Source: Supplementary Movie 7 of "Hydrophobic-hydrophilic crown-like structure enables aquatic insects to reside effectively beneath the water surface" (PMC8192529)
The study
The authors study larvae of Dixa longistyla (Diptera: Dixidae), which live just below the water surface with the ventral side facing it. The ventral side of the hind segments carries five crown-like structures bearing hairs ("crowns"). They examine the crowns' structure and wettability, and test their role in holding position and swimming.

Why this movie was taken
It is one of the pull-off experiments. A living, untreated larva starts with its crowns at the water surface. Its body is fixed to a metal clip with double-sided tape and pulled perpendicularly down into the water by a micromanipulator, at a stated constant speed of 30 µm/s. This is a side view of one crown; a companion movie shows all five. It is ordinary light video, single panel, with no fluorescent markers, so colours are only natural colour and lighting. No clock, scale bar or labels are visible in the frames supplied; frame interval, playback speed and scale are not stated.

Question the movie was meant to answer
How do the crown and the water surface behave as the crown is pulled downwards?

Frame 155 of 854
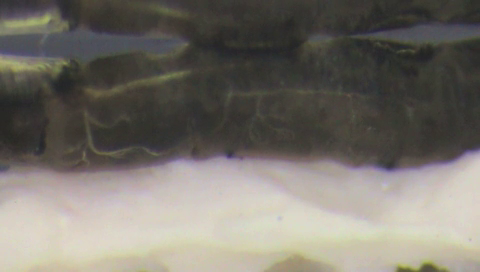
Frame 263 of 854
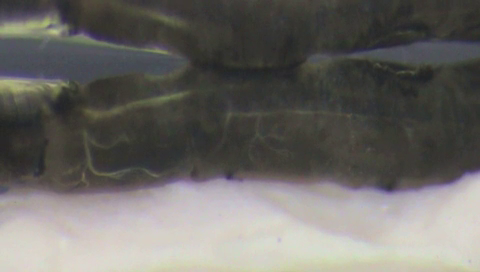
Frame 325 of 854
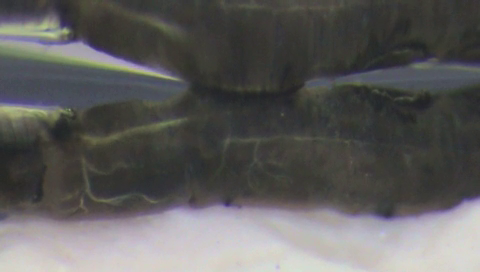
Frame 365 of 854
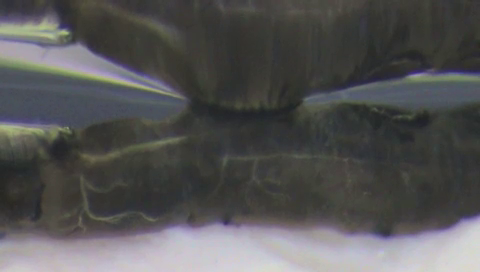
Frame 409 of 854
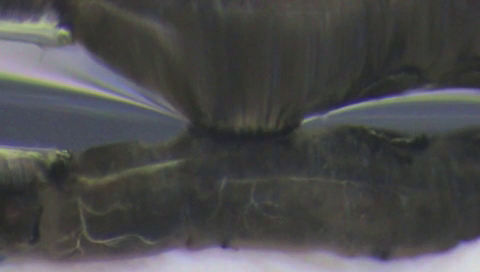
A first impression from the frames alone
Crown glint vanishes on joining the air and is back at once after release, suggesting a retained air layer. A bright strip lies within the submerged crown, becomes a closed ring-like glint and darkens as the crown joins the surface (about 115-122), and is present again in the first images after release (671, 817), with no domed or escaping bubble. Underwater air layers on repellent surfaces are known to look silvery. If this is air, the crown carries a primed dry patch that can rejoin the surface without first having to dry. Shiny wet cuticle under changed lighting is not excluded.

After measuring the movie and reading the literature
One midge crown may keep air underwater
In one midge larva, a bright strip in the crown that grips the water surface went dark as the crown joined the surface and was back in the first image after it was pulled off, which could be a thin pocket of kept air, but nobody has tested whether it is air.

No movie here tests whether the bright strip is gas: that needs degassed water, pressure, a wetting agent or varied light, and could not be run. The claim below is therefore limited to one crown.

Meniscus midge larvae hang from the water surface by five hairy crowns. In this movie a mounted larva rises until its hindmost crown joins the surface, then is pulled down until the crown lets go.

The glint change is real: 1 of 1 joining. In a box moving with the body it reads 117 at frame 115, 66 at 117 and 53 at 121, while the terminal cylinder, trachea, body wall and second crown change by at most about two levels from 115 to 117. After release it is back in the first decoded frame (126 at 671). The cylinder brightens then too, so lighting accounts for part of the return.

Two details of the first reading were wrong. The 'ring' is the crown with its mirror image in the surface. And the movie is cut: frames after 717 match those before 671, so the second release is probably a replay. Both returns also fall on cuts.

Is it air? Slightly more likely than not, about 55%. For it: the abrupt local loss, and the white lobed sheet that the mirror image shows on the crown's top. In Movie 3, 2 of 5 submerged crowns have strong bright centres. Against it: the other 3 of 5 do not, the one crown in Movie 4 has dark, wet-looking hairs, and the crown's centre was measured as superhydrophilic. Light redirected by the meniscus from shiny wet hairs remains a serious rival, about 35%.

The claim that kept air primes rejoining is not supported. All 5 of 5 crowns in Movie 3 rejoined, including the 3 with only thin rims, one of them among the first. A thin rim might still edge a flat air film, so this is evidence against, not a refutation.

The source paper shows the strip in Fig 5b and bright centres in Fig 4a without comment, and says that larvae do not rely on bubbles. Figs 1, 3, 6 and 8 were not seen as images. The nearest paper opened concerns mosquito siphon lobes, which fold under water, open on the surface and tend to hold a bubble. What is left as new is possible air retention in a non-respiratory crown, a modest case of a known kind.

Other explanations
1. Reflection from wet cuticle or hair bundles, redirected when the meniscus forms and restored when it goes (about 35%). For: light paths change at both moments; the cylinder rises 24-29 levels at release; Movie 4 hairs look wet. Against: controls flat at 115 to 117; broad bright sheet in the mirror image. Untested by light angle.
2. Surface-reflection artefact (about 5%). For: the 'ring' is crown plus mirror image. Against: strip present at frames 1 and 853, far from the surface.
3. Splice or compression artefact (about 3%). For: four cuts, replayed release, and both returns fall on cuts (671, 817). Against: the 115 to 117 loss is not at a listed cut; the strip is stable for tens of frames.
Qualification to the air reading: air could come from mounting or handling rather than being normally kept. The movies do not separate these.

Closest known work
Nearest opened paper: PMC5316934 (passages). Aedes togoi siphon lobes are hydrophobic, fold to a hollow cone under water, spread on the surface, and tend to hold an air bubble. Same: hydrophobic flaps that open on the surface. Different: a respiratory siphon whose bubble comes from the spiracle, another family. Left as new: possible air kept in a non-respiratory Dixa crown after pull-off, seen in 1 crown here and possibly 2 of 5 in Movie 3. PMC8192529 (source, opened): shows the strip, does not discuss it. PMC8874901 (passages): says insect hairs stabilise bubbles and that bubbles aid reversible underwater adhesion; robotic. Abstract only, not opened: PMC8545753 (ladybird pad bubble), PMC5453153 (silvery sheen of a plastron), PMC3148060 (Notonecta air film). Six searches found no Dixidae paper on this; older non-open literature was not reachable.

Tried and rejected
Global lighting change at joining: rejected by four control boxes. At release it is not rejected, since the cylinder brightened too. Drift: body-tracked boxes, template correlation 0.95-0.97 around joining; the tracker slipped about 28 px sideways at 701-715, so those values rest on the pictures. Two independent releases: rejected as a probable replay. Ring as outline of an air film: rejected, it is crown plus mirror image. Priming of reattachment: not supported by Movie 3. Movie 3 boxes are fixed, so values from frame 370 onward, when the larva moves, are approximate. No calls remained for further tests at the second submission.

